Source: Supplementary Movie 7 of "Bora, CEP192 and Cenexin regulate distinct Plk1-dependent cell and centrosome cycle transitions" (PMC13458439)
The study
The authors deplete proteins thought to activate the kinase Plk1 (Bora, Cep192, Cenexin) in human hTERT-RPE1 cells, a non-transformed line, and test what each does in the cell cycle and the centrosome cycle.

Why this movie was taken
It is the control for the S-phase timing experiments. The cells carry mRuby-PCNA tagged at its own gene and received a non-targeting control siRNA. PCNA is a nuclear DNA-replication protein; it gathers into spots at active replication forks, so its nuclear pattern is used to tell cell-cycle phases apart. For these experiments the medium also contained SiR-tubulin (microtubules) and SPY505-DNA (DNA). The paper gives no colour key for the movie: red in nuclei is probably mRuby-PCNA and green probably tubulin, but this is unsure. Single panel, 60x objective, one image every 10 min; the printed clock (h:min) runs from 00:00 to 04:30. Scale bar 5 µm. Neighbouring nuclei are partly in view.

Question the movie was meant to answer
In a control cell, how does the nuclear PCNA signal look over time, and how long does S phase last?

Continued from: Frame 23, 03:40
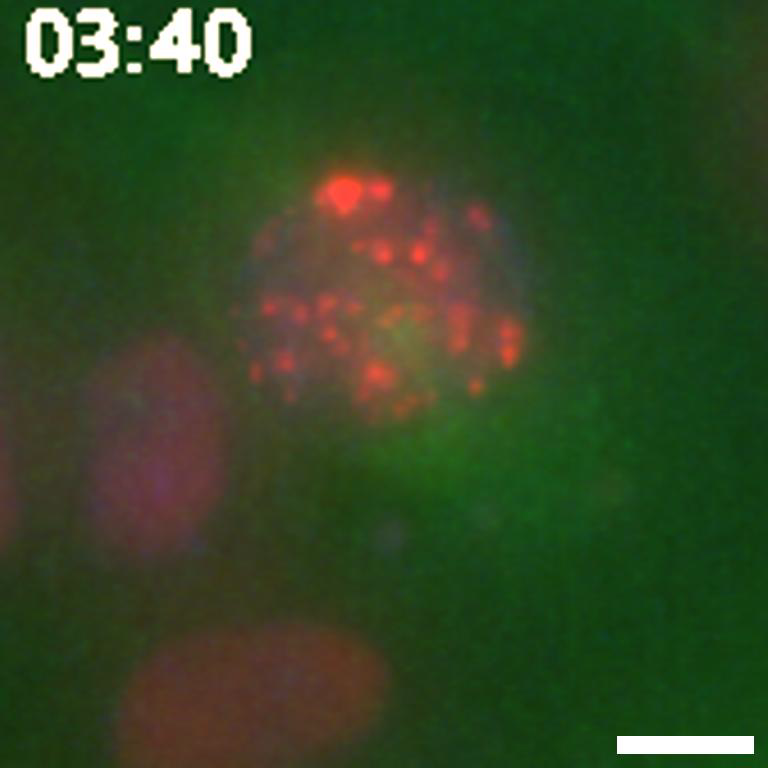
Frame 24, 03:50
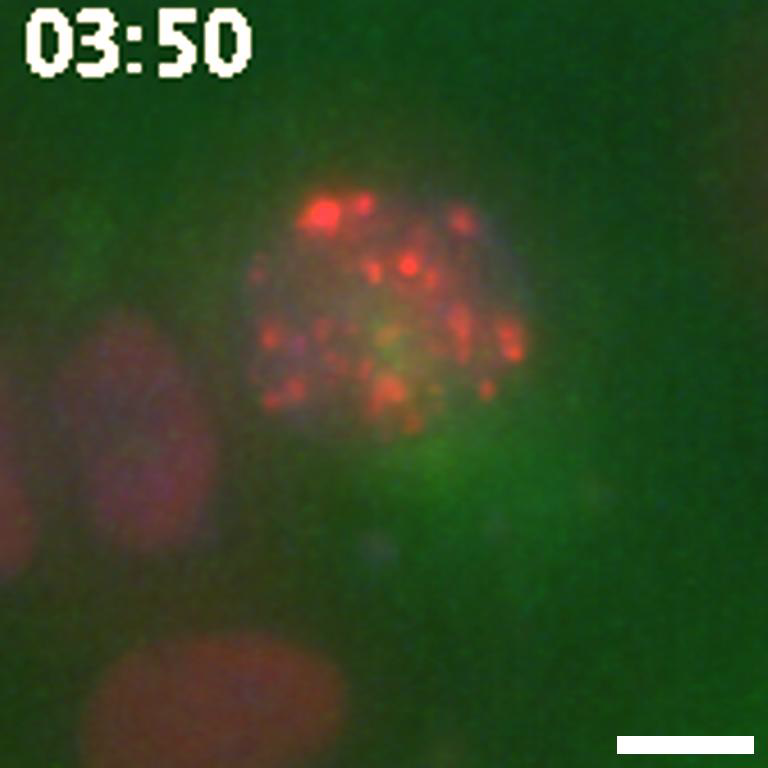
The central cell is still in late S phase, and its replication is probably narrowing to fewer domains. In the interior group facing the post-mitotic neighbour, several presumed mRuby-PCNA spots become faint and hazy while one near the nuclear edge stays distinct, suggesting that clamps have unloaded as those stretches finish. Of the two similarly bright foci near the former central streak, one is now clearly stronger. The large peripheral focus persists but no longer grows. Defocus could explain some of the fading, but bright foci elsewhere stay compact; synthesis is not complete.

The foci turn together by roughly 10°, so the nucleus again rotates largely as a unit. The presumed tubulin spot stays bright and shifts less than half a micrometre relative to the nuclear centre, so a centrosome above or below the nucleus remains plausible.

The post-mitotic neighbour's nucleus is larger and dimmer, consistent with continuing early G1 expansion. The nucleus entering beside it looks richer in PCNA relative to DNA, but only its rim is in view, so whether it is the sister stays open.

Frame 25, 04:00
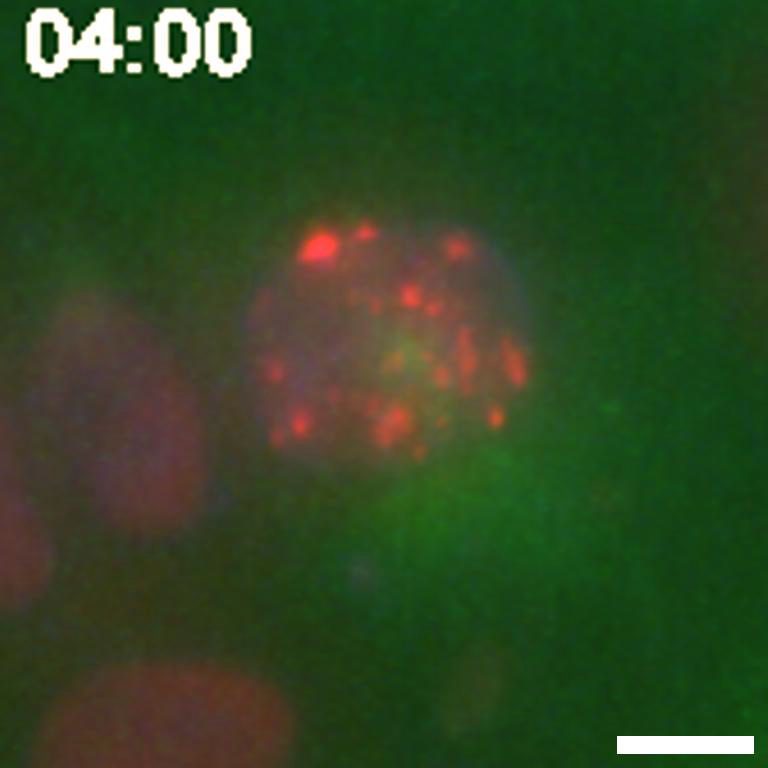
The central cell is still in late S phase, but more of its last replication domains are probably finishing. Of the two foci near the former central streak, the weaker one has almost lost its presumed mRuby-PCNA, completing the decline seen at 03:50, while the stronger one remains compact beside a third, dimmer spot. The interior group facing the post-mitotic neighbour fades further, leaving mostly smooth nucleoplasm. Because sharp foci persist nearby, clamp unloading explains this better than overall defocus.

Other domains are still active. The large peripheral focus stays the brightest, though slightly smaller, and its small partner dims. One spot near the edge facing the neighbour strengthens as the spot beside it weakens, and a site near the microtubule-dense region brightens. S phase has therefore lasted at least the four hours recorded.

The foci shift together by just over 1 µm while the presumed tubulin spot stays compact and does not follow. It is therefore not fixed to the nucleus, which is still compatible with a centrosome in the cytoplasm above or below it.

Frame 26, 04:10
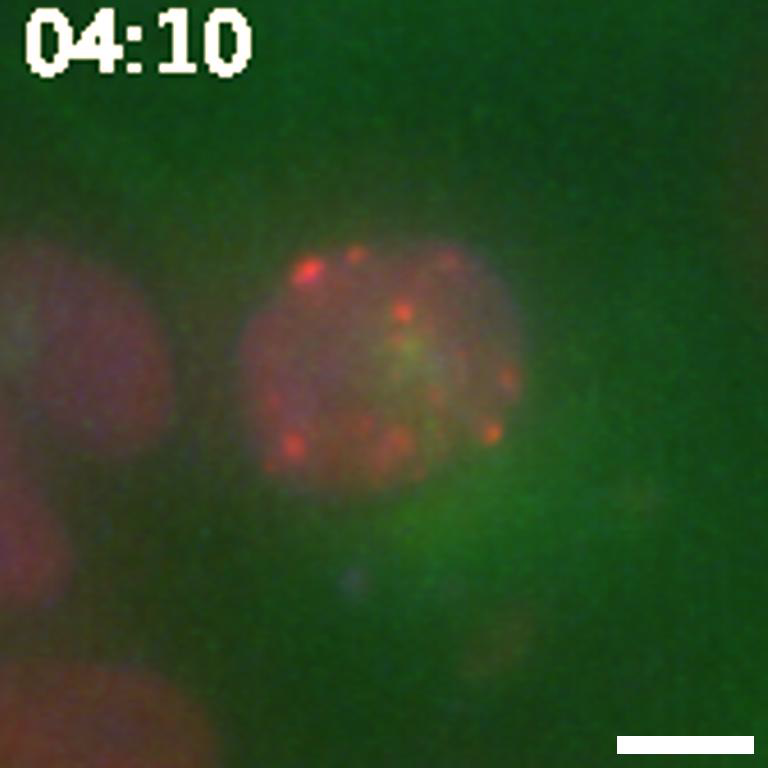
The central cell is probably nearing the end of S phase, as replication stops at many of its remaining domains within 10 minutes. The row of presumed mRuby-PCNA foci facing the microtubule-dense side almost disappears, the dim spot beside the compact central focus is lost, and the large cluster across the nucleus becomes a weak haze. The nucleoplasm becomes more even, but places without foci brighten by only about 2%, so this frame gives no clear sign that unloaded clamps refill the free pool; losing out-of-focus haze could mask a small rise. Some defocus may add to the fading, but several foci remain compact, so it would not easily explain the whole change. This is the most widespread loss so far.

Replication is not finished: the large peripheral focus, now smaller, still has PCNA, as do its small partner, the central focus and a few edge sites. These are probably the last domains to finish, and the nucleus is not yet smooth enough to call G2.

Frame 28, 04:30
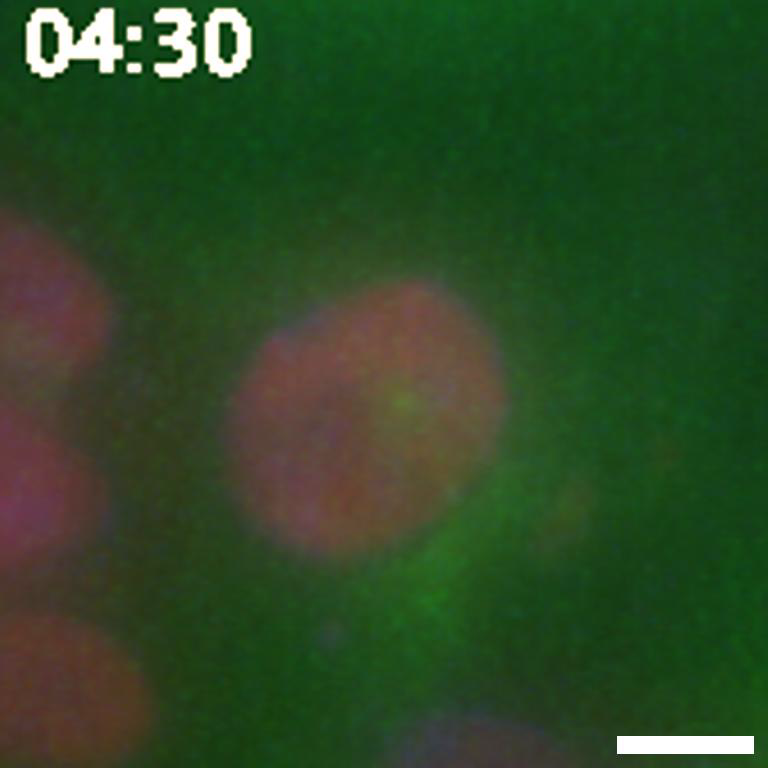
The central cell has probably finished S phase and entered G2. By 04:20 the large peripheral focus, the brightest at 04:10, has dwindled to a faint remnant, and the focus near the edge facing the post-mitotic neighbour is almost gone. Only the compact central focus, one site at the edge near the microtubule-dense region and some weak haze remain distinct. By 04:30 these too are lost, and presumed mRuby-PCNA fills the nucleus evenly apart from a dimmer area, probably a nucleolus. In other human cells, the ATAD5 complex unloads clamps after synthesis (PMC9180478), returning PCNA to the free pool; the evenness here fits that, although the nucleoplasm itself does not brighten. Some defocus is possible, but the nuclear edge stays as sharp as before, the presumed tubulin spot is still compact at 04:30, and the losses are stepwise.

Foci were visible from 00:00 to 04:20, so S phase lasted at least 4 h 20 min; its start was not recorded. The tubulin spot again moves with the nucleus, but centrosome number remains unclear.

The two nuclei beside this cell now have nearly the same PCNA-to-DNA ratio, unlike the smooth-nucleus neighbour, which supports their being sisters.

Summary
During S phase, PCNA clamps encircle DNA at replication forks and gather into foci; when synthesis ends they unload and PCNA spreads evenly through the nucleus. This control RPE1 cell was already replicating at 00:00, with faint patches of presumed mRuby-PCNA at the nuclear edge and inside, probably mid S phase. By 02:00 replication had concentrated in fewer, larger domains, including an elongated central body and a peripheral band, as expected for late-replicating heterochromatin. From 02:40 to 03:40 the central body thinned, partly refilled and broke into compact foci while the peripheral focus grew. Foci then disappeared domain by domain, most widely at 04:10. A few remained at 04:20, and the nucleus was smooth at 04:30, so the cell had probably entered G2. A smooth-nucleus neighbour lost its nuclear PCNA by 02:30, showed a chromosome bar at 02:40, probably had separated its chromosomes by 02:50 and rebuilt a PCNA-containing nucleus from 03:00, which supports the marker assignment.

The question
The movie answers partly. It clearly shows how nuclear PCNA changes: edge and interior patches (00:00), large late domains (02:00, 03:00), compact bright foci (03:40), then an even nucleus with a dimmer probable nucleolus (04:30). S phase ended between 04:20 and 04:30, within the 10 min sampling. Its full length cannot be read, because foci were already present at 00:00 and neither a smooth G1 nucleus nor a clear early-S pattern came first. Duration is therefore at least 4 h 20 min in this one cell. Smoothness at 04:30 rests on one frame in one focal plane, but the nuclear edge stayed sharp, and in the paper's G2 control (Supplementary Movie 8) a nucleus likewise lost its last foci and then stayed smooth until mitosis about 4 h later. The definition matters: the unevenness of nuclear PCNA, whose maximum others use to mark S/G2 in RPE1 cells (PMC5464964), peaked about 03:40, some 50 min before the last foci went.

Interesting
The peripheral focus grew from about 01:30 to 03:40, then fell to a remnant by 04:20. It could be a satellite block or the inactive X firing its origins in sequence. The growth is fairly certain, the identity a guess. Imaging PCNA, then fixing the same cell for X and satellite DNA FISH, would test it.

Total nuclear PCNA signal rose by about 40% up to 03:40, then fell by nearly a fifth by 04:30, while nucleoplasm between foci did not brighten as foci vanished. The rise fits PCNA accumulation reported in RPE1 S phase (PMC5464964). The fall is unexplained: unloaded clamps may spread out of the imaged plane, leave the nucleus or be degraded. I am moderately sure of the fall; a smooth neighbour dimmed only about 5% from 03:10 to 04:00. Z-stacks summing total mRuby, with FRAP of the free pool and ATAD5 depletion, would test it.

The nucleus turned as a unit (about 20° at 01:20, 10° at 03:50). Between 01:40 and 02:30 a presumed tubulin spot went from just outside the nuclear edge to about 2 µm from the nuclear centre, and it overlapped the nucleus to the end. The nucleus may have been drawn over or under its centrosome by dynein, but the cause is a guess, and the spot did not always follow the nucleus. A centriole marker in 3D, with dynein inhibition, would test it.

